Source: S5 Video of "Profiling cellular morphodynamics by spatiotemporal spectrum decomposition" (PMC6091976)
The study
The authors film single migrating Cos7 cells (monkey kidney, fibroblast-like), track the cell outline from frame to frame, measure local protrusion and retraction velocity in small sectors along the edge, and break these velocity series into instantaneous frequencies and amplitudes.

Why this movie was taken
It is one of a pair of spontaneously moving, unstimulated cells used to compare edge motion between different regions of the same cell. The cell was plated on fibronectin and not perturbed. The grey image is widefield epifluorescence, 40x objective; by the methods it should be mCherry-lifeAct, which labels actin, though the caption does not say so. The band of windows along the edge is a computed overlay: red windows have higher motility (2 µm/min or more), blue windows lower motility (below 2 µm/min). Single panel. Images every 10 s for 30 min; the printed clock runs from 00:00 to 30:00 (min:s). Scale bar 20 µm.

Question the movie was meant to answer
How are higher- and lower-motility edge regions arranged around this cell, and does that arrangement, or the cell's shape, change over time?

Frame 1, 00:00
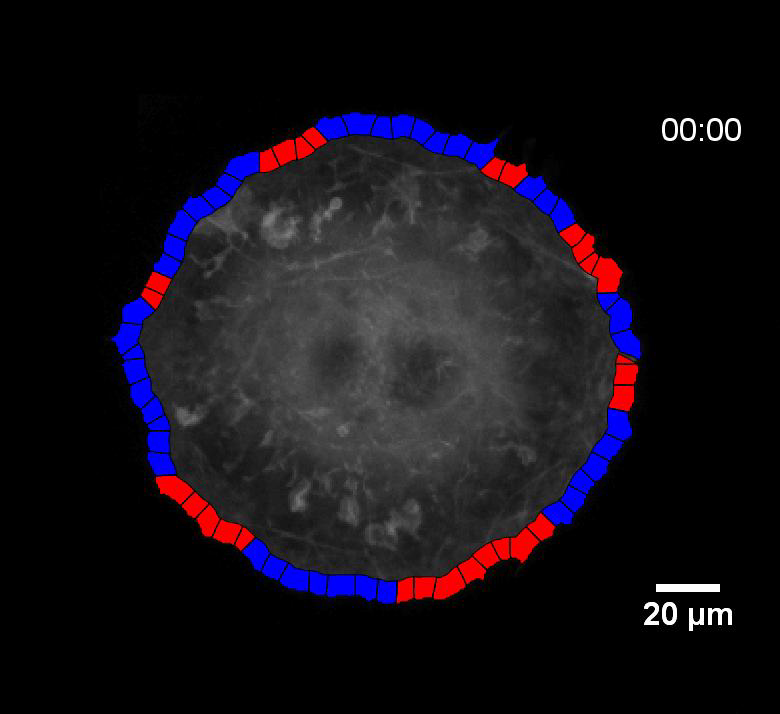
This Cos7 cell moves by remodelling actin at its margin. In migrating cells generally, Rac signalling and Arp2/3 build branched actin that pushes the membrane out, integrins grip the fibronectin, and actin flow, membrane tension and Rho-driven myosin contraction pull the edge back. Polarized cells concentrate protrusion at one front. With no stimulus here, any pattern must come from the cell itself, and the experiment asks whether active edge regions persist, shift or coalesce, and whether the cell's shape follows.

At the start the cell is broadly spread, nearly round and about 155–160 µm across, with no evident front or rear. Higher-motility windows make up a little over a third of the margin, in seven separate clusters divided by quieter stretches; the longest covers one arc and others sit on distant sides, so the classification is regional but not polarized. A class summarises edge speed. It does not say whether the edge is advancing or retracting, or what it is doing at this instant.

Inside, the presumed lifeAct signal shows fine actin bundles, some running along the margin, and bright curled or ring-like patches, probably dorsal ruffles or macropinocytic cups. Two dim central areas are probably nuclei, which would make this large cell binucleate. The overlay covers the lamellipodium, so actin at the very edge cannot be judged.

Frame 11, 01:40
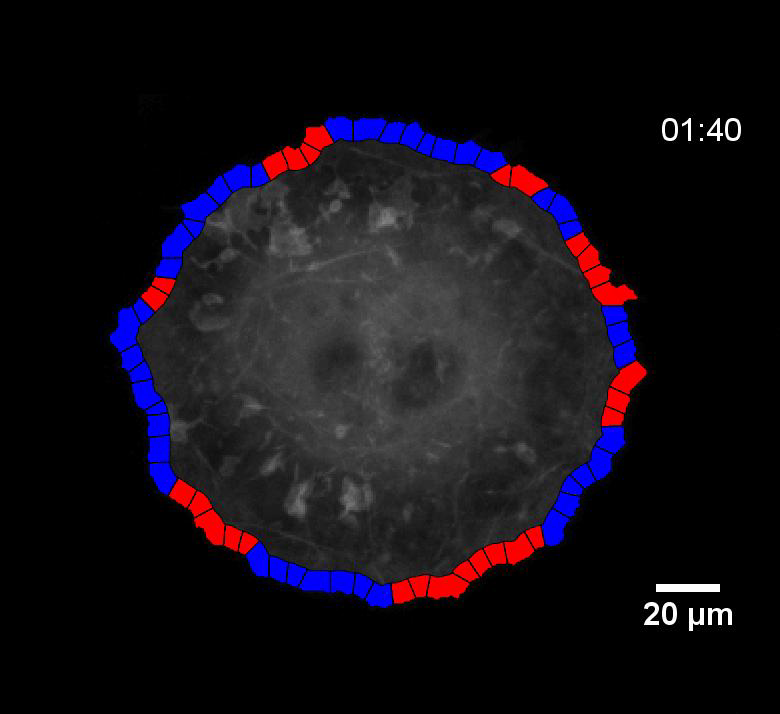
The cell remodels its margin locally without polarizing. Around the upper-right arc and down the lower right the edge draws back a few micrometres, while two points on the side between them stick out as blunt spikes, so the outline turns scalloped. Probably adhesions hold those points while actin flow and myosin pull in the edge beside them, though brief local protrusion would look similar.

Dorsal actin turns over faster than the overall shape: ring-like patches near the lower margin vanish, one near the left margin becomes distinct, and a patch behind the upper-right edge stretches into a folded band, then breaks up, leaving a compact spot beside fading fragments. Such lifetimes suit Arp2/3-driven ruffles or macropinocytic cups; uptake is not shown. The longer bundles persist, suggesting more stable cross-linked actin.

All seven higher-motility clusters keep nearly the same windows while the edge changes. These labels are therefore probably averaged over time, and their constancy is not independent evidence that activity persists.

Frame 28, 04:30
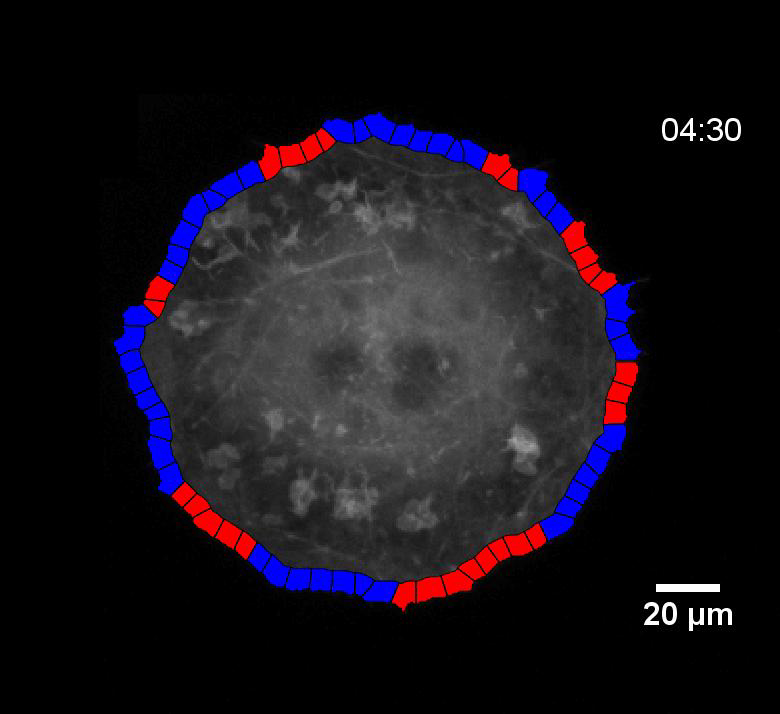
The cell keeps building and dismantling dorsal actin while its margin evens out locally, still without polarizing. A small patch inside the lower-right margin brightens and thickens by about 03:30 and persists, and a new patch emerges nearer the bottom around 03:00 and enlarges. The ring near the left margin fades before another patch gathers close by. This repeated local renewal fits ruffling or cup formation driven by Arp2/3 actin assembly, though folding membrane would also raise the widefield signal.

At the edge, the scallop on the lower-right side fills by about 3 µm up to 03:20, probably by protrusion; the lobe beside it then draws back about 2 µm, leaving that stretch smooth by about 04:10, although it is labelled lower-motility. One right-hand spike blunts. Its neighbour sends out a fine thread that reaches about 4 µm beyond the spike's earlier tip by 03:20 and swings to a new angle. That outward growth and sideways movement favour a filopodium over a retraction fibre; in other cells oblique filopodia move laterally and change direction quickly [PMC2910478].

Seven higher-motility clusters remain; the spike's change of class looks like a shift in window boundaries, not slowing.

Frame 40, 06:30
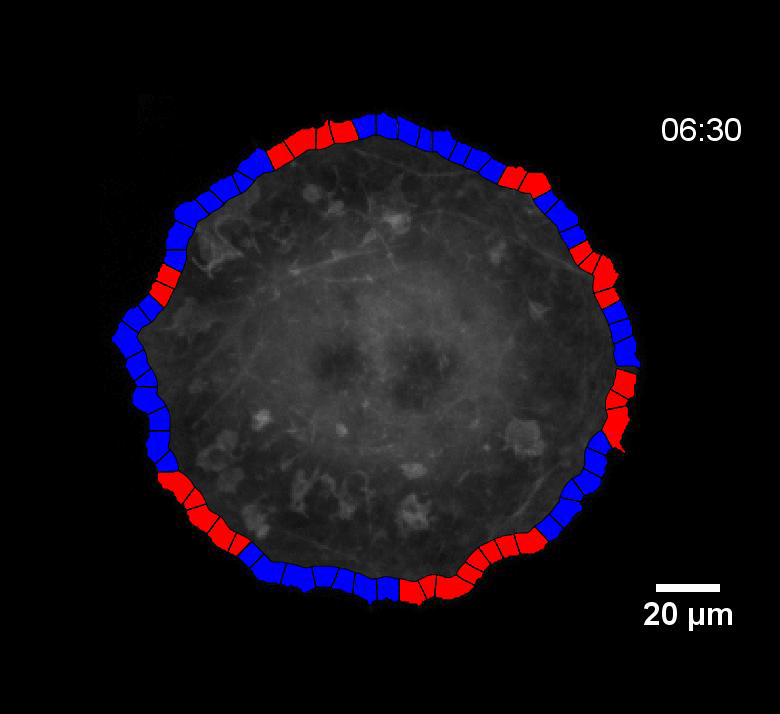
The cell withdraws one spike and pushes out a neighbouring lobe, so its margin is reshaped locally, still without a front. The fine thread on the upper-right spike shortens and is gone by about 05:30. The spike beneath it then draws back, so that together they lose about 6–7 µm of reach, while the edge just above fills out about 3 µm into a rounded lobe. A retracting filopodium, with fresh actin assembly spreading the membrane beside it, would explain this; an adhesion letting go of a retraction fibre is not excluded.

At the lower right, the edge recedes slightly while the lobe beside it extends, about 1 µm each way, so the notch between them deepens. A second recession farther up leaves a new pointed corner. Actin flow and myosin are probably pulling between held points.

The compact dorsal patch near that side opens into a broader, ring-like disc, as an expanding ruffle or cup would, while the patch behind the upper-right edge disperses. Seven higher-motility clusters remain, scattered around the cell; both the lobe and the notch lie in them.

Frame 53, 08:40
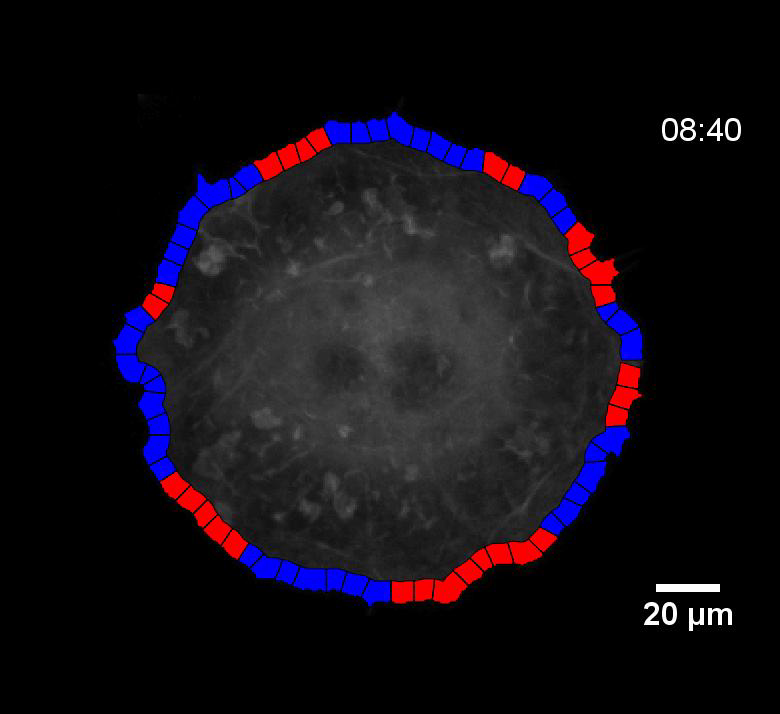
The cell moves neighbouring edge segments in opposite directions within a couple of minutes and still has no front. By 08:20 the lower-right margin is nearly straight because the lobe on one side of the notch draws back about 2 µm while the shoulder on the other side advances about 2 µm. By 08:40 both flanks have pushed out about 2–3 µm and a shallow indentation is back. The notch floor itself moves by no more than about 1 µm throughout, so protrusion and retraction beside it, not filling and collapse of the notch, explain the change; an adhesion or weak assembly probably keeps the floor still. On the left, the margin below the pointed projection draws in about 2 µm, leaving a blunt lobe that is probably held by adhesion. The upper-left corner advances 4–5 µm and ends in a spike. Fine threads extend beyond the right-hand spike; these could be filopodia or retraction fibres.

Dorsal actin also turns over: the lower-right disc becomes ragged and fades into fragments, and the ring near the bottom disperses. This resembles collapsing ruffles more than clear cup closure. Meanwhile, the upper-right patch brightens and the upper-left one rounds up, so assembly continues elsewhere.

Seven higher-motility clusters remain dispersed, one of them spanning the notch.

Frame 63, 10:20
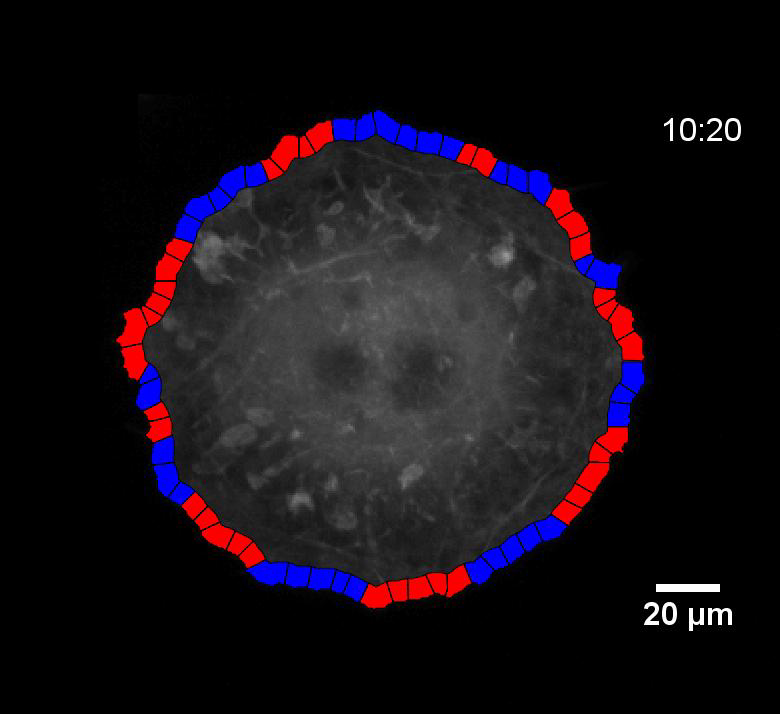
The cell evens out its lower-right margin while it loses a spike elsewhere, so protrusion and retraction stay local and no front forms. From about 09:20 the lobes on both sides of the notch draw back 2–3 µm; the floor then moves out about 2 µm, mostly after 09:50, and the margin is nearly straight by 10:20. Retraction of the flanks and renewed assembly in the notch therefore both contribute. The upper-left spike is gone by 09:00, leaving a blunt corner, probably after its adhesion released; the right-hand projection holds.

The broad, ring-like dorsal patch at the upper right contracts to a compact bright spot by 10:20, while another patch appears beneath it. In other cells spontaneous dorsal ruffles contract and collapse to one point before forming macropinosomes [PMC11507850]; uptake is not reported here. A second patch condenses near the bottom by about 09:30 and persists.

Motility classes switch all around the cell at 10:00 without any matching jump in the edge, so each window had probably held one label for a whole ten-minute block. The new block has nine higher-motility clusters covering about half the margin. Over the block just ended the edge moved about 0.9 µm/min under either label, measured over one-minute steps, so the redrawn classes do not show that motion spread.

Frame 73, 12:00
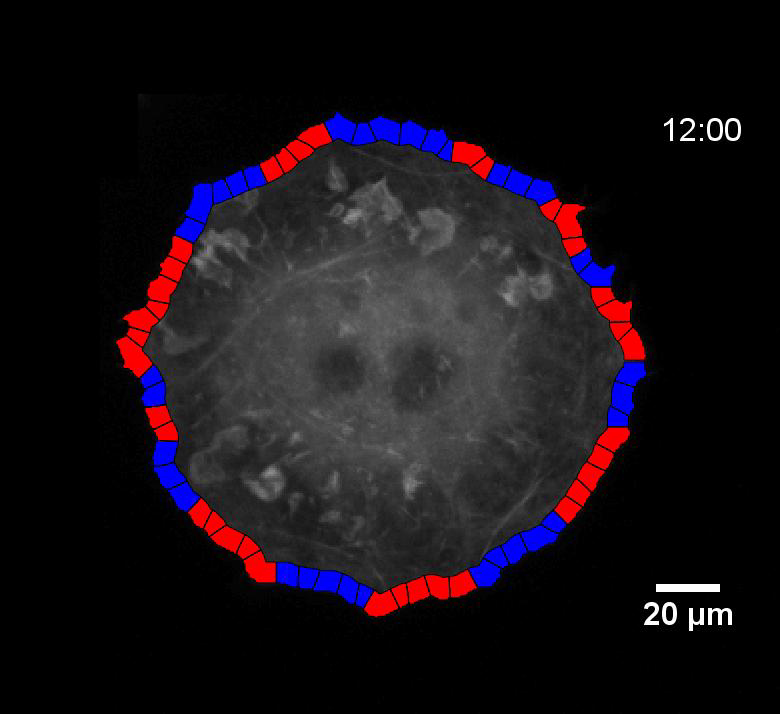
The cell shifts dorsal actin assembly to new sites while its outline becomes more polygonal, still without a front. The compact upper-right spot stays bright until about 10:50, then loosens into faint fragments by 12:00; this fits disassembly of a ruffle or of actin around a closed cup, and does not settle which. The patch beneath it enlarges and resolves into two bright lobes, and a neighbour toward the top grows steadily into a broad, curled disc. Ruffling also expands near the lower left. Local Arp2/3-driven assembly at some sites alongside loss at others would explain this.

Around the margin, the upper-left corner pushes out about 4–5 µm while the edge just below it draws in by only 1–2 µm, so the corner sharpens mainly by protrusion. A new point emerges at the upper right by 10:50, apparently by slight protrusion as the edge above it recedes. The bottom corner also extends by about 3 µm. Several corners thus advance at once on different sides, probably through separate bursts of assembly.

Nine higher-motility clusters remain dispersed; the right-hand projection's brief class change again looks like shifting window boundaries.

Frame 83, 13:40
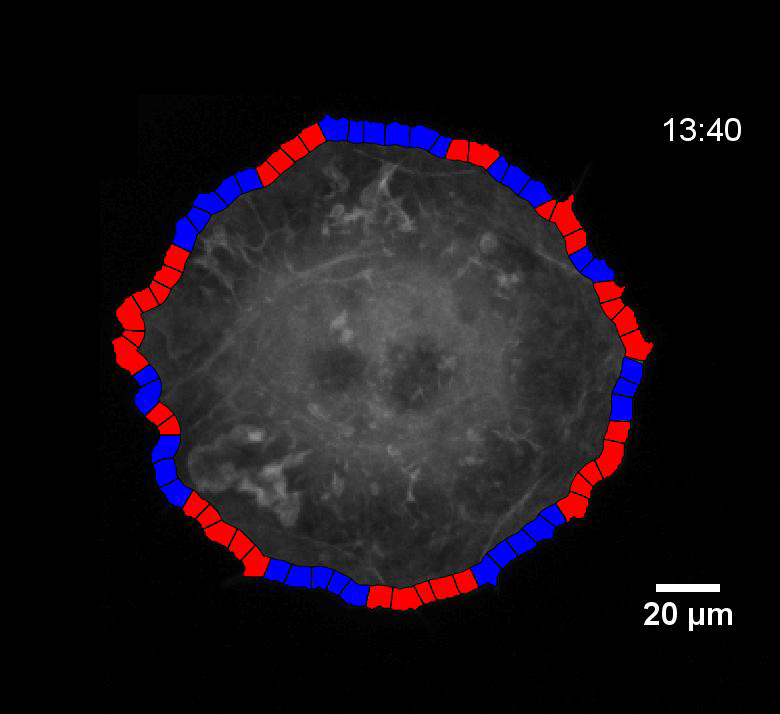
The cell dismantles much of the dorsal actin in its upper half and builds it up near the lower left. The broad, curled disc near the top fades from about 12:30 and is gone by 13:40; the two-lobed patch shrinks to a small remnant, and the neighbouring ruffles thin into branching strands. In contrast, separate lower-left patches enlarge and form one folded complex. A shift in local Arp2/3-driven assembly would explain this, perhaps through competition for shared actin, though both regions had gained actin together in the previous interval, which speaks against a simple trade-off.

At the margin, the left projection broadens by protruding up to about 6 µm along its upper flank, the largest edge movement in this interval. The upper-left corner gives back its recent advance of 4–5 µm and becomes blunt, and the bottom corner loses its recent extension. At the upper right, a thread several micrometres long appears by about 13:10; its new outward reach favours a filopodium over a retraction fibre.

Nine higher-motility clusters remain dispersed, and no front forms.

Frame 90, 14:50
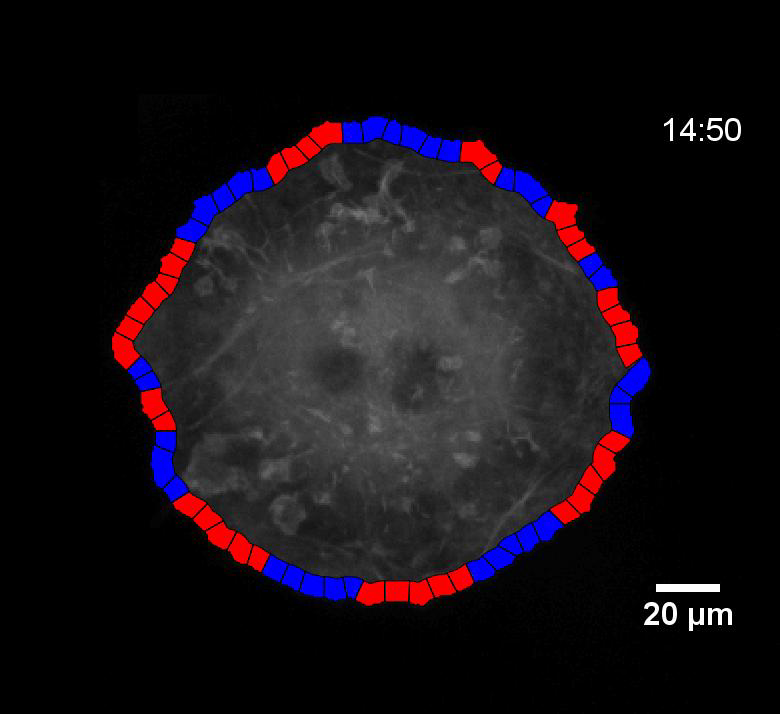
The cell takes apart the folded actin complex near its lower left and briefly drives its left projection outward. The bright connecting folds thin from about 14:00, leaving a dim curved sheet, a small remnant and a separate patch that opens into a ring by 14:50. A ruffle breaking up, with one piece reorganizing as a cup, would look like this; closure is not shown. Small patches appear along the upper left and near the top, and others gather at the upper right, but the total dorsal signal in the upper half hardly changes. The lower-left loss is therefore not matched by an equal gain above, which fits independent local cycles better than a direct exchange of actin.

The left projection's stepped upper flank straightens as its tip pushes out about 4 µm to a single point by 14:10; the tip then falls back by 14:50, a protrusion and retraction completed in about a minute. The margin also loses fine projections: the upper-right thread and its spike withdraw, supporting a short-lived filopodium, and the lower-left corner smooths. The right-hand projection stays but becomes rounded; its quieter label at 14:50 probably reflects reassigned windows, because the overlay missed the tip at 14:40. Nine higher-motility clusters remain dispersed.

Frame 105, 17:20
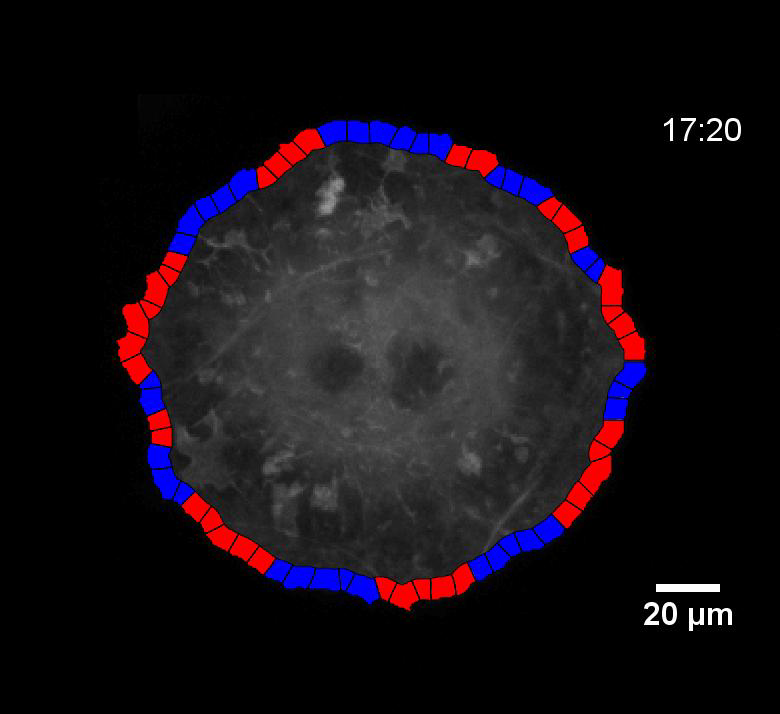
The cell gathers dorsal actin into a few dense patches while its margin advances and retreats locally, still without a front. Near the top, a faint sheet draws down into a bright, compact patch from about 16:00 as the neighbouring folded ruffle thins to branching strands. Two patches inside the lower right merge and are brightest around 16:30, and others cluster at the upper right. Folding or cup closure could concentrate actin this way; new assembly could too. At the lower left, the broad sheet becomes ragged, and the ring beside it opens into separate folds rather than closing.

On the right, the shoulder above the projection advances about 3 µm by 15:40 while the tip shortens, then recedes as the tip partly re-extends. Assembly probably shifts between adjacent edge segments, though their coupling is untested. The left projection broadens again along its upper flank, and a bottom spike formed by 15:20 persists. Nine higher-motility clusters remain dispersed.

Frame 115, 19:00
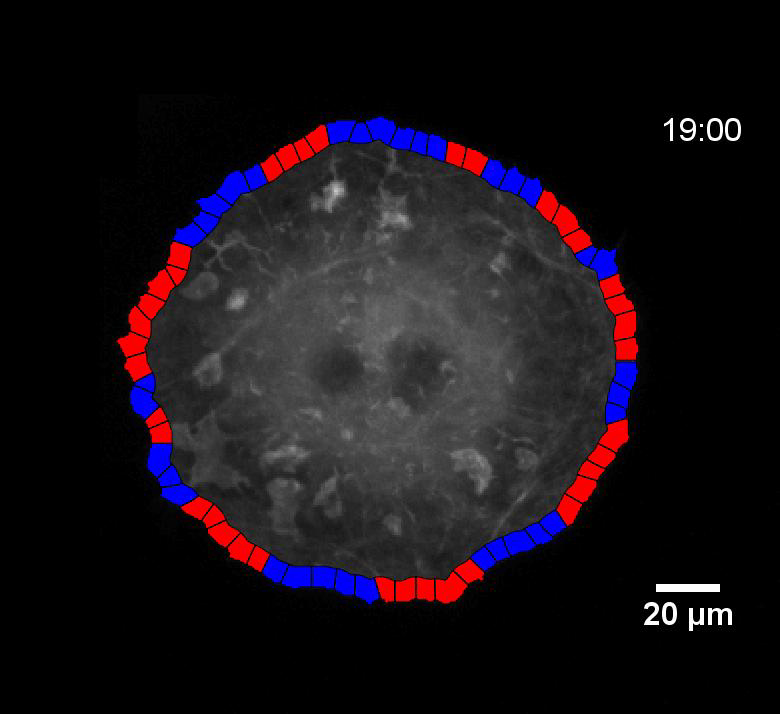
The cell flattens its long-lived right-hand projection, so even that held point was temporary. The notch above the projection fills while the most prominent point moves up the margin. It stands as a small peak at 18:30–18:40, then withdraws, leaving the side nearly smooth about 3 µm inside the old tip. Probably an adhesion let go as protrusion passed to the neighbouring edge. The shoulder farther up sharpens instead: its point advances about 5 µm by 19:00 and carries a faint thread several micrometres long. New outward reach makes a filopodium likelier than a retraction fibre. The bottom spike is lost.

Dorsal assembly moves again. The upper-right patch curls into a ring by 17:40–17:50, then breaks open and shrinks to a remnant, a ruffle that collapsed rather than clearly closing as a cup. The lower-right patch grows into a broad, curved fold. Near the left margin, a rimmed patch and a compact bright spot emerge by 18:10, and a rounded disc by 19:00.

Nine higher-motility clusters remain dispersed, and no front forms.

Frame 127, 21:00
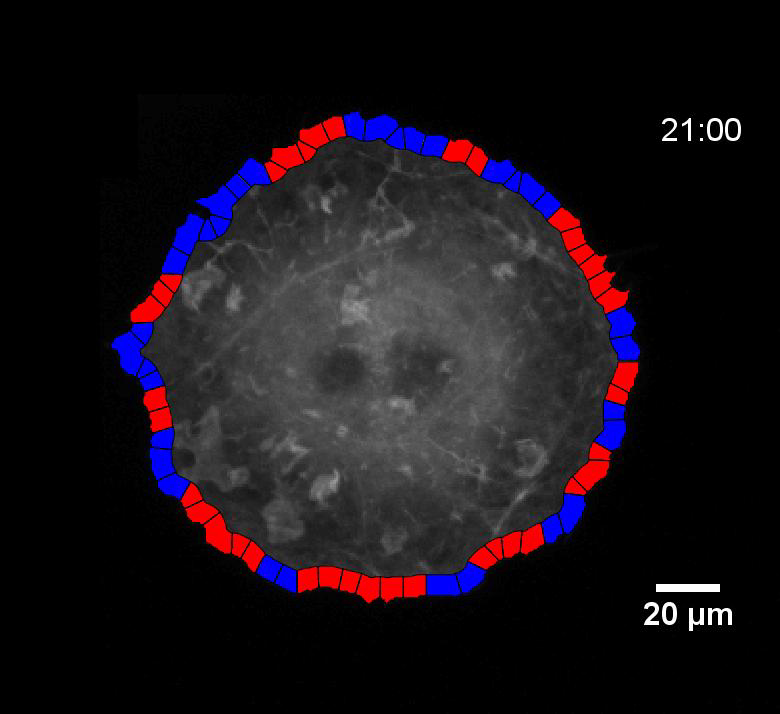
The cell sharpens its left projection and reshapes the margin beside it, still without a front. Just below the projection the edge recedes about 4 µm while the tip moves out only slightly, so it now stands out mainly by local withdrawal, probably around a held adhesion. At the upper left, a lobe advances beneath a spike, leaving a narrow cleft. The point on the right shoulder withdraws about 5 µm, yet its faint thread lengthens from about 7 to 15 µm and reaches well beyond any earlier margin there. Growth during withdrawal of its base could leave a retraction fibre, but the new outward reach and changing angle favour a filopodium.

Dorsal assembly relocates again. The two top patches shrink or thin into strands, the lower-right fold breaks into branches as its neighbour opens into a ring, and a rimmed patch on the left fades. Meanwhile, one patch grows above the nuclei from 20:00, and a lower-left patch condenses into a bright curl.

Motility classes switch again at 20:00 without an edge jump, so windows here keep one label per ten-minute block. Ten dispersed clusters still cover about half the margin; the left projection now carries the lower-motility label.

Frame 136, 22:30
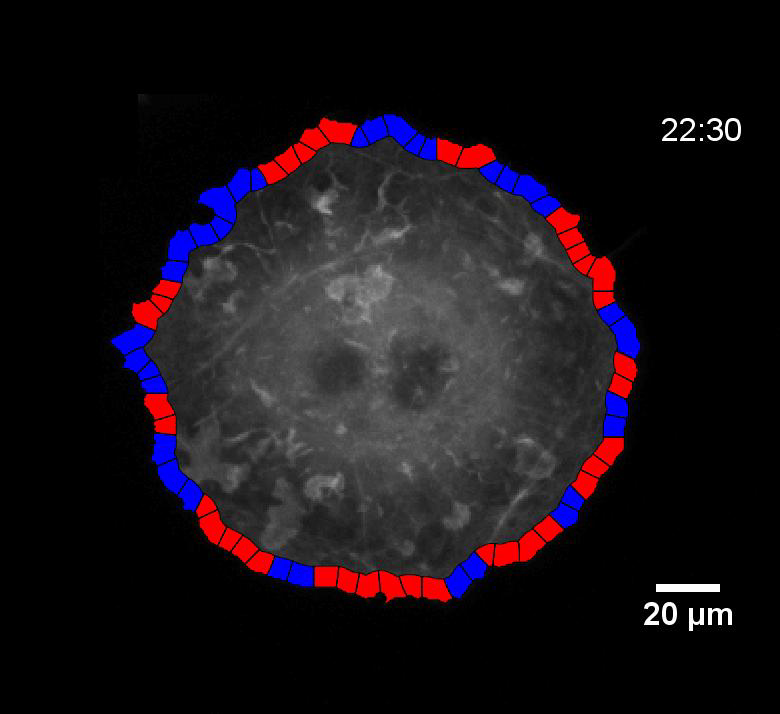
The cell fills steps in its lower-right margin while withdrawing elsewhere, still without a front. The staircase-like outline there becomes nearly straight between about 22:00 and 22:20, with parts advancing roughly 2–3 µm, probably through a short burst of actin assembly. The upper-right shoulder recedes about 4 µm, and the top margin sinks between two corners. At the upper left, the lower lobe draws back, opening the cleft into a rounded bay about 5–6 µm deep by 22:10. The long upper-right thread keeps its length of about 15 µm but swings to a steeper angle; a free tip that moves sideways further favours a filopodium over an anchored retraction fibre.

Dorsally, the patch above the nuclei spreads from about 9 to 20 µm and becomes two-lobed, like an expanding ruffle. A lower-right patch forms by 21:40 and enlarges, while the patch below the nuclei vanishes and the neighbouring ring fades.

Ten higher-motility clusters remain dispersed; the left tip's brief relabelling probably reflects shifting windows.

